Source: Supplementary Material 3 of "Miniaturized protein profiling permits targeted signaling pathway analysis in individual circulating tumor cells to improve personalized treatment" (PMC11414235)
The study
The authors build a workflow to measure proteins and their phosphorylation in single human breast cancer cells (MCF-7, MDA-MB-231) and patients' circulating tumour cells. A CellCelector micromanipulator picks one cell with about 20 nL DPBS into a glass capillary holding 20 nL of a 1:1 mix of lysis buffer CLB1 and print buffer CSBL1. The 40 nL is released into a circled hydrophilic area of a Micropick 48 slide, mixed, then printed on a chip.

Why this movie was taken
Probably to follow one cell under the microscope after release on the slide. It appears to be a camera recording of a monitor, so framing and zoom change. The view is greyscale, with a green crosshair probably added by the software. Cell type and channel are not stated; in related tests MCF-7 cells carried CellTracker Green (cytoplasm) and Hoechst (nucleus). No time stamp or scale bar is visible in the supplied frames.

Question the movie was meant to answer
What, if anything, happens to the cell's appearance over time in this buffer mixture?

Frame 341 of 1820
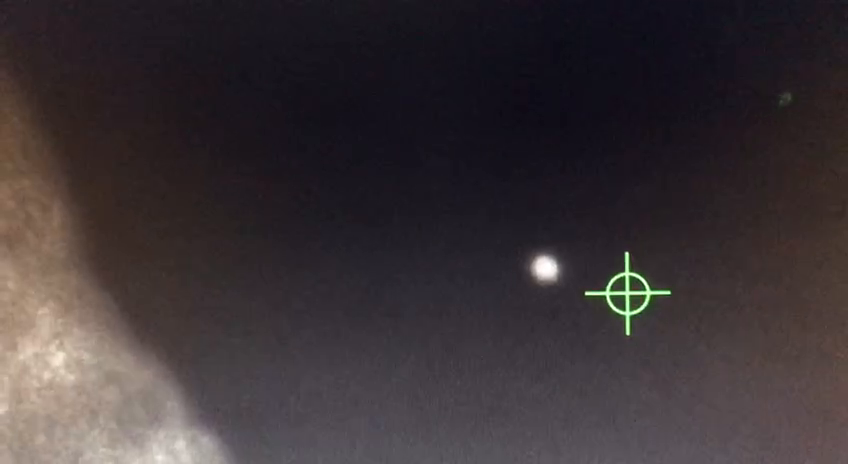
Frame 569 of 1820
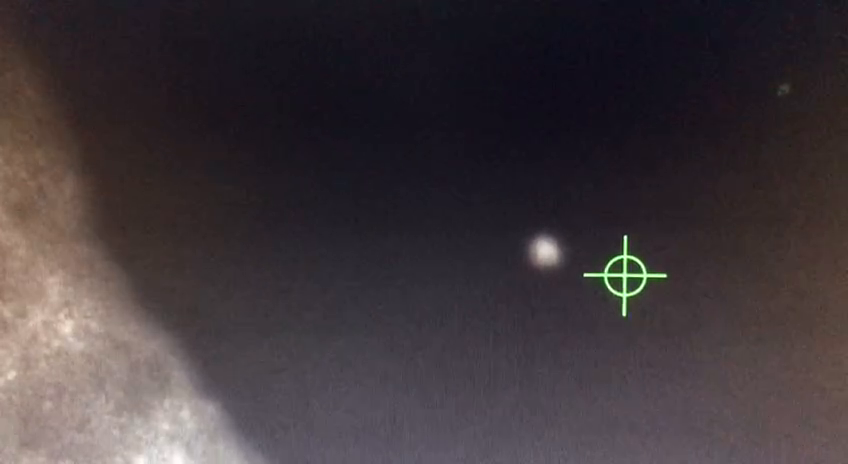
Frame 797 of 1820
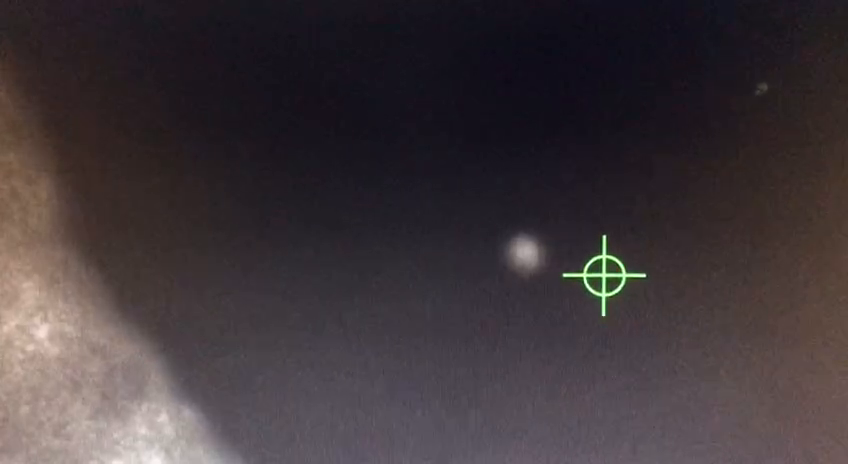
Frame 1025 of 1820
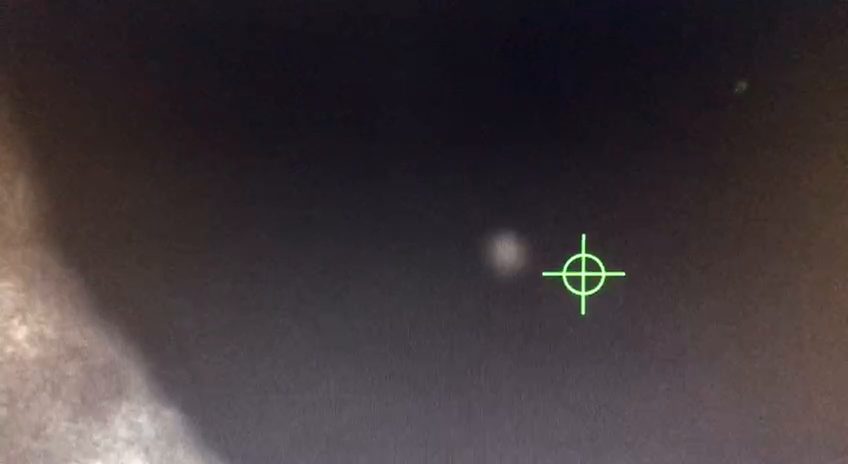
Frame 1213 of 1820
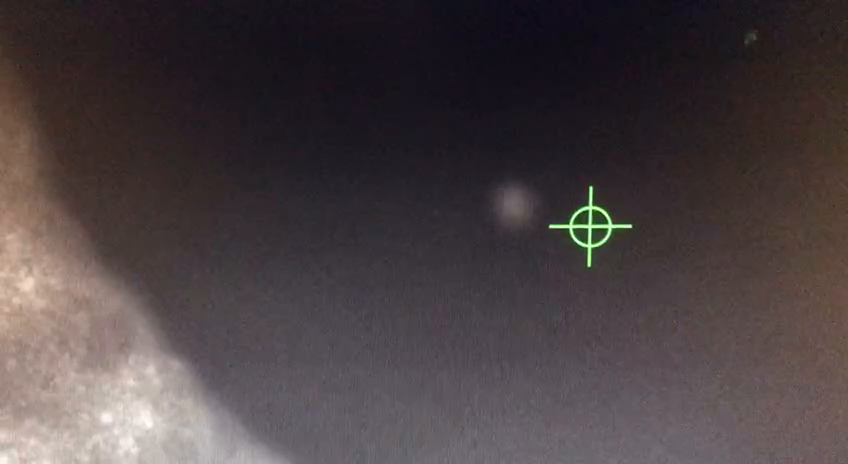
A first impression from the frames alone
The cell broadens about twofold in place while keeping most of its recorded light, and the slide surround stays sharp. Frames: the compact, near-saturated spot becomes a wide, even grey patch without a burst, tail, blebs or fragments. The notes measure about 2.2 times the starting width relative to fixed landmarks. From frame 569 to 1441 the peak falls by about 70% but the summed grey value by only about a third. Knowledge: popping and free diffusion would disperse soluble label quickly, whereas chromatin can decondense as one cohesive mass. Widefield defocus also spreads light while roughly conserving its sum. Inference: a swelling nucleus or flattened residue fits, but so does the cell alone rising above the slide. The surround excludes only a focus change shared by both. Broadening: confident. Cause: open.

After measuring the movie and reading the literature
Lysing cell spreads and fades in place
In one recording, one fluorescent cell, probably in lysis buffer, slowly turns from a small bright spot into a wider, dimmer, soft-edged patch while its surroundings stay unchanged, as expected if its contents loosen and disperse, although the cell drifting out of focus cannot be ruled out.

The deciding tests could not be run: the movie has no z-stack, refocus, bead, separate dye channels or clock, and it follows one cell (1 of 1). The cause is therefore open.

The observation itself holds. The movie shows one fluorescent cell in a hydrophilic well, filmed off the instrument's monitor. Measured against the on-screen crosshair and without clipped pixels, the cell's width grows smoothly 1.7-fold from frame ~499 to ~1779. The quoted 2.2-fold needs earlier, saturated frames. From ~579 to ~1459 the peak falls 73% and the fitted total 35%; from ~499 the total falls 42%. After the camera zooms out, exposure rises and the total rebounds, so late light values cannot be used; width stays continuous across that change.

Two controls argue against the recording as the cause. The slide rim keeps its brightness within a few percent, with texture varying by framing. A small upper-right speck keeps constant width and amplitude; because a speck sits at about the same screen position in all three movies, it is a mark on the monitor or camera path. It says nothing about focus inside the drop.

The simplest account is the lysis the authors intended. The mix contains urea, thiourea and detergent, and Fig. 2A shows both dyes fading by 2-3 minutes in the 1:1 mixture. Assuming 30 frames per second and a 200-micrometre bar, the spreading coefficient is near 1 square micrometre per second, slow enough for a bulky residue such as loosening chromatin. Neither lysis nor chromatin is shown directly here.

Several measurements cut against a clean reading. The profile becomes slightly less Gaussian with time, whereas pure diffusion predicts the reverse, and a sharp-edged swelling body fits only with heavy blur. Defocus of the cell alone fits the profile as well as anything. It predicts a peak of about 0.36-0.45 of the start, against 0.25 measured, but bleaching or leakage could make up the difference, and display linearity was not tested.

Neither companion movie can test a repeat: MOESM2 shows a released cell only briefly and saturated, and MOESM4 is mainly bright-field printing. The paper reports watching lysis and its duration, but no broadening was found in the text, Figs 1-2 or supplement read. The nearest opened paper shows isolated nuclei swelling two- to five-fold in area on decondensation. What remains new is one width trace from one cell of unknown label: an expected behaviour, modestly interesting.

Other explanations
1) Cell alone moves out of focus (with or without bleaching/leakage), about 30%. For: defocus from a blurred start gives q 1.05-1.22, as close to the data as any model; a rise of roughly 30 um at an assumed NA 0.3 suffices, which a 40 nL drop could hold. Against: a released cell should sink; no re-sharpening. Peak ratio measured at 1.54-fold width is 0.25 (~499 to ~1459), against about 0.45 simulated from a blurred start and 0.36 from a sharper one (but with q 1.39); extra light loss is needed. These comparisons assume a linear display and camera, which was not tested.
2) Soluble label diffusing alone, about 5%: expected to vanish in seconds.
3) Flattening or spreading of the remnant on the BSA-coated slide, about 3%: not separable by width.
4) Phone focus/exposure or shared stage defocus, about 2%: opposed by the monitor mark and rim.
Saturation explains part of the 2.2-fold figure but not the 1.7-fold growth in unclipped frames. Bleaching alone cannot widen the profile; the rim is a different emitter, so it does not exclude bleaching of the cell.

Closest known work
Nearest opened: PMC8933507 (passages). Isolated human nuclei swell 2-5-fold in cross-sectional area in EDTA/low salt (about 1.4-2.2x in diameter, my arithmetic), with median 40% loss of locus intensity per area. Same: size of widening and dilution as one body. Differs: isolated nuclei, no detergent or urea, reversible, label known. Left as new: only one width trace of one cell of unknown label, in a nanolitre lysis drop.
PMC11414235 (source, opened): same buffers and assay; reports fading and lysis time, not broadening.
PMC5591254 (opened, passages): Triton single-cell lysis; calcein vanishes, nucleus stays in trap. Broadening not described in passages read.
PMC3279217 (opened, passages): HeLa chemical lysis, calcein gone by 12 s; cytosolic dye, microwells.
PMC3694102 (not opened): ion-dependent chromatin compaction.

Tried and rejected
The upper-right speck as an in-drop focus control: rejected, it recurs at about the same screen position in all three movies, so it controls only the recording. Profile shape to separate swelling, diffusion and defocus: depends on the unknown starting blur. Linear versus square-root growth: not distinguishable. Fixed-aperture sum truncates the widened patch, so a fitted integral was used. Light totals after the zoom-out: not comparable. Rim registration for drift was noisy with framing. A first speck fit failed on a coding error. MOESM2 as a repeat: too short and saturated. Title/abstract searches found no direct report of broadening during single-cell urea/detergent lysis.

